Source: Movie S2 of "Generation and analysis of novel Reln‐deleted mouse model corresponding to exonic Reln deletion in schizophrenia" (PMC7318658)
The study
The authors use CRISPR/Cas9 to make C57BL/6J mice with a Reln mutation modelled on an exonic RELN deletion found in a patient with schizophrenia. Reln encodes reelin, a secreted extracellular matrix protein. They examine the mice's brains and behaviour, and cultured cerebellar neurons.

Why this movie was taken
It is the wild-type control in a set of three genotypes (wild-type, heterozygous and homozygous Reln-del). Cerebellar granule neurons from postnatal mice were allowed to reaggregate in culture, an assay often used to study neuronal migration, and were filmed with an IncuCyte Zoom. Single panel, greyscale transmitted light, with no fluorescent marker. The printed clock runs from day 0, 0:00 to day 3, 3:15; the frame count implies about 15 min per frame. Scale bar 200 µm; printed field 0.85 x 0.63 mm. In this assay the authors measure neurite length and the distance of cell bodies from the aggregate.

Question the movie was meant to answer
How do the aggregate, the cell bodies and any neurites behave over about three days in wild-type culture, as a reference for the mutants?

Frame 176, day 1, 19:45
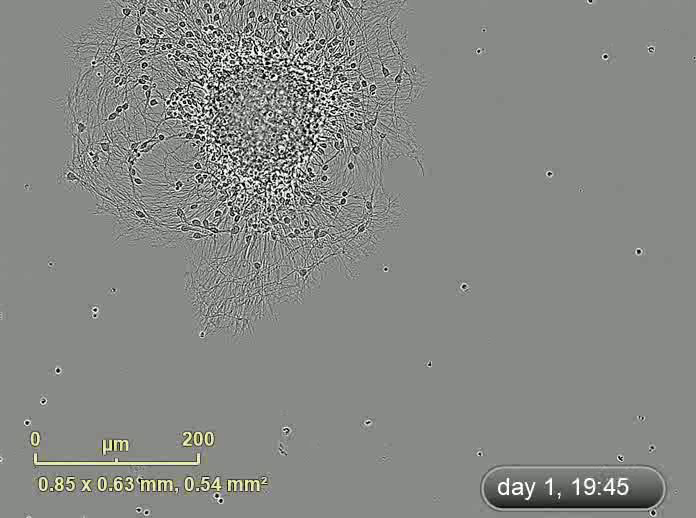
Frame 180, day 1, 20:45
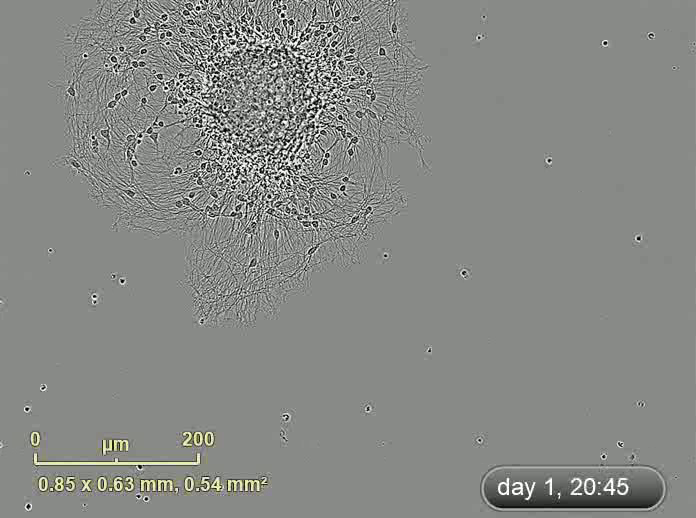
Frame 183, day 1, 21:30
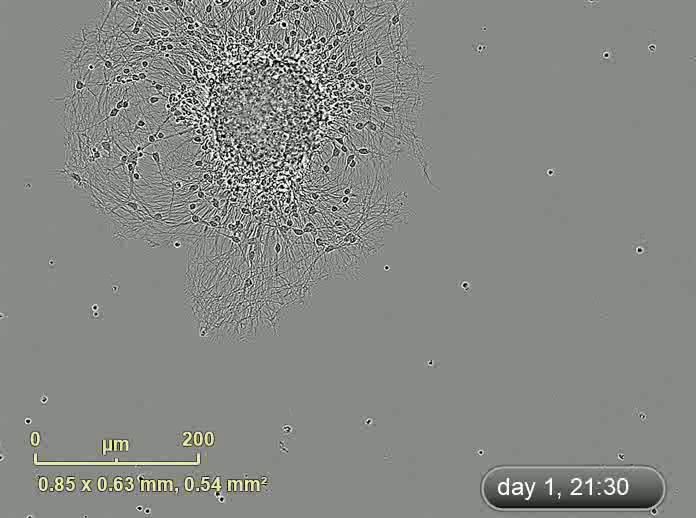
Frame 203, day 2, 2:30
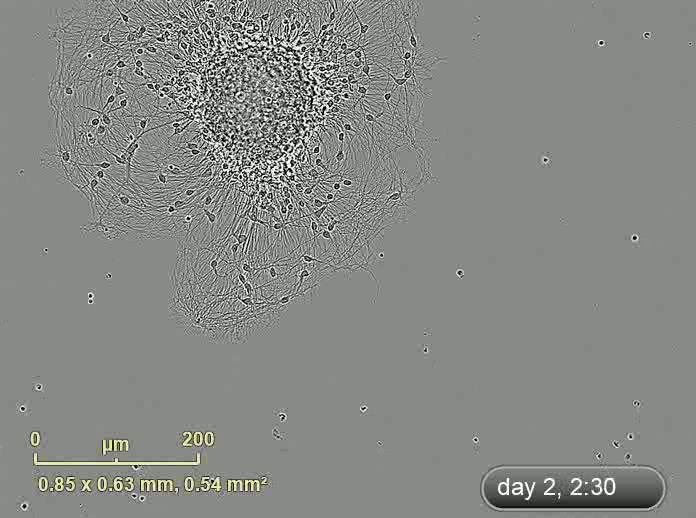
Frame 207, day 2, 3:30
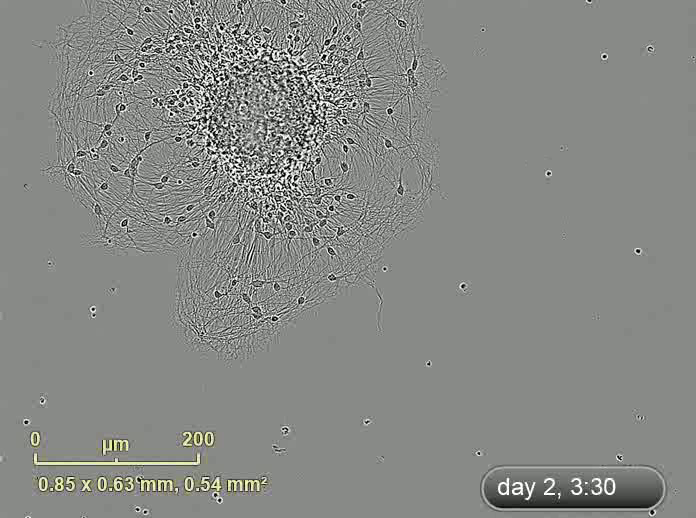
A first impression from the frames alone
Somata run sideways along the border in both directions and sometimes reverse toward the core. Seen: one soma slides about 45 µm along the border in an hour (day 1, 19:45-20:45). Another returns 30-35 µm coreward (day 2, 4:45-5:45). A third goes about 50 µm back along the fan's margin (day 2, 9:30-11:15). Two neighbours on one margin leave in opposite directions. Known: granule neurons can turn perpendicular to radial neurites in microexplants. Inference: the track sets the axis but not the sign of movement. The assay's readout, distance from the aggregate, could then score a motile cell as poorly migrating, or hide a mutant defect in direction.

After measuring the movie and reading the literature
Young neurons travel sideways near the halo's edge
Near the outer edge of the fibres around a cultured cell cluster, nerve cells move mostly around the cluster rather than away from it, in either direction, and a few turn back, so distance from the cluster only partly reflects how far they have travelled.

The cause was not tested: there is no label and no manipulated substrate, and the paper's Fig. S1 image could not be opened. What can be settled is what the cell bodies do.

Neurons leave this wild-type aggregate over a halo of neurites that run outward and, near the border, also around it. The first reader saw cell bodies sliding along the border both ways and sometimes turning back. This is real. After registration removed scan jumps of up to 17 µm, 2 of 3 timed examples match. One soma runs 45 µm along the border while gaining 12 µm outward; another runs out, pauses and returns 31 µm coreward on a different process. The third travels 38 µm, not 50, and never reverses: it follows a margin that slants inward. One pair, 14 µm apart, does leave in opposite circumferential directions.

Over 345 moving hours from 210 track fragments, 57% are mainly tangential against 50% for undirected motion, a small excess. It is concentrated where the first reader looked: within 30 µm of the halo edge 72% of 109 moving hours are tangential, against 52% and 47% deeper. The heterozygous movie gives 73% of 128 at its edge. Against the claim, the wild-type excess disappears in the last third (45%). Reversals are rare, 2 of 100 hour pairs. The homozygous movie is too sparse to test.

Cells move individually: neighbours barely move with them, and those on one axis go opposite ways about half the time. Movement aligns with local fibres above an in-halo control (differences 0.24 and 0.26, confidence intervals above zero), though weakly, and not for every subset. Guidance by neurites is thus likely, but persistent cells confined to the mat would also turn along its edge.

The concern about the assay is half right. Radial change is about half the path in substantial runs, and path predicts outward gain weakly; over all long tracks the relation is moderate. Whether distance hides a mutant defect is untested with one field per genotype.

The paper's Results and Discussion report shortest distance and neurite length, and say that dense cells hindered trajectory analysis. Backward nuclear steps are known in this culture, tangential granule-cell migration in vivo, and the same group has shown wandering RELN-deleted human neurons. The edge effect, with its counts, is what is added: an ordinary behaviour, usefully quantified.

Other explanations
1. Stage jitter: real in raw frames, removed; debris steady to 0.4 px. <2%. 2. Halo drift or sheet contraction: predicts neighbours moving together; they do not (n=1553). <5%. Fibre movement itself was judged by eye only. 3. Identity swaps: events 1-2 followed frame by frame; event 3 separation at least 18 µm against steps of at most 12 µm. 5% for these; 2 of 10 automatic reversal candidates doubtful. 4. Geometry: a run along a margin not concentric with the core changes radius without reversal; this accounts for event 3 (80%). A misplaced centre does not: shifting it by 15 px gives 55-58% (WT) and 60-64% (heterozygous). 5. Confinement: a persistent walker that cannot leave the fibre mat must turn along its edge, with no circumferential track needed. This predicts the same edge effect as fibre guidance, and is not excluded; about 30%. 6. Free random walk: fits deeper zones and late WT (about 50% tangential) but not the edge or the 81% forward persistence. 7. Other cell types: no marker; 10-15% for single cells. 8. Contact with another soma triggers turning: event 2 ends in a small group; one case, cannot tell.

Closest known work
Nearest: PMC11310688 (opened by passages): same cells, same reaggregate culture; nuclei advance 'with frequent backward steps' at 30-s intervals and directional reversal is discussed. Left as new: the tangential share near the halo edge, both senses equal, and 30-50 µm returns. PMC6052151 (opened by passages): same group and imaging system; human RELN-del neurons 'wander', with lower directionality ratio and mostly unchanged path length, so the warning that distance misses direction is already theirs; differs in cell type. PMC5766509 (opened by passages): postmitotic granule precursors migrate tangentially in all directions in vivo; cites Guan 2007 on slit-2-induced reversal (not opened). PMC2766073 (opened): Cadherin-2-deficient zebrafish granule cells go the wrong way in 39% (11 of 28) at normal velocity. PMC5331215 (opened): drebrin steers granule-cell direction. PMC3236753 (opened): multidirectional tangential interneuron migration. Perpendicular granule-cell migration in microexplants (Nakatsuji and Nagata) is from memory only; not returned by searches.

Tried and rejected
First registration script failed, redone in a check. Event 3 as a reversal: rejected. The neighbour in event 3 as a clean opposite-direction pair, and the two event 1 somata as neighbours: both withdrawn. First alignment control sampled positions off the halo; replaced by in-halo control, result stands. Tangential movement as dominant everywhere: rejected; it is near 50% beyond 30 µm from the edge and absent as an excess late in WT. The 30-µm bands were chosen once, without tuning, but after seeing the overall result. The tracker discards ambiguous links and steps over 17 µm, so it undercounts the fastest and most crowded cells. Top of the WT halo is out of view. Restricting to >20 µm/h gives 61% (n=122, CI 51-70) and 75% (n=79, CI 64-84). Genotype difference not claimed.

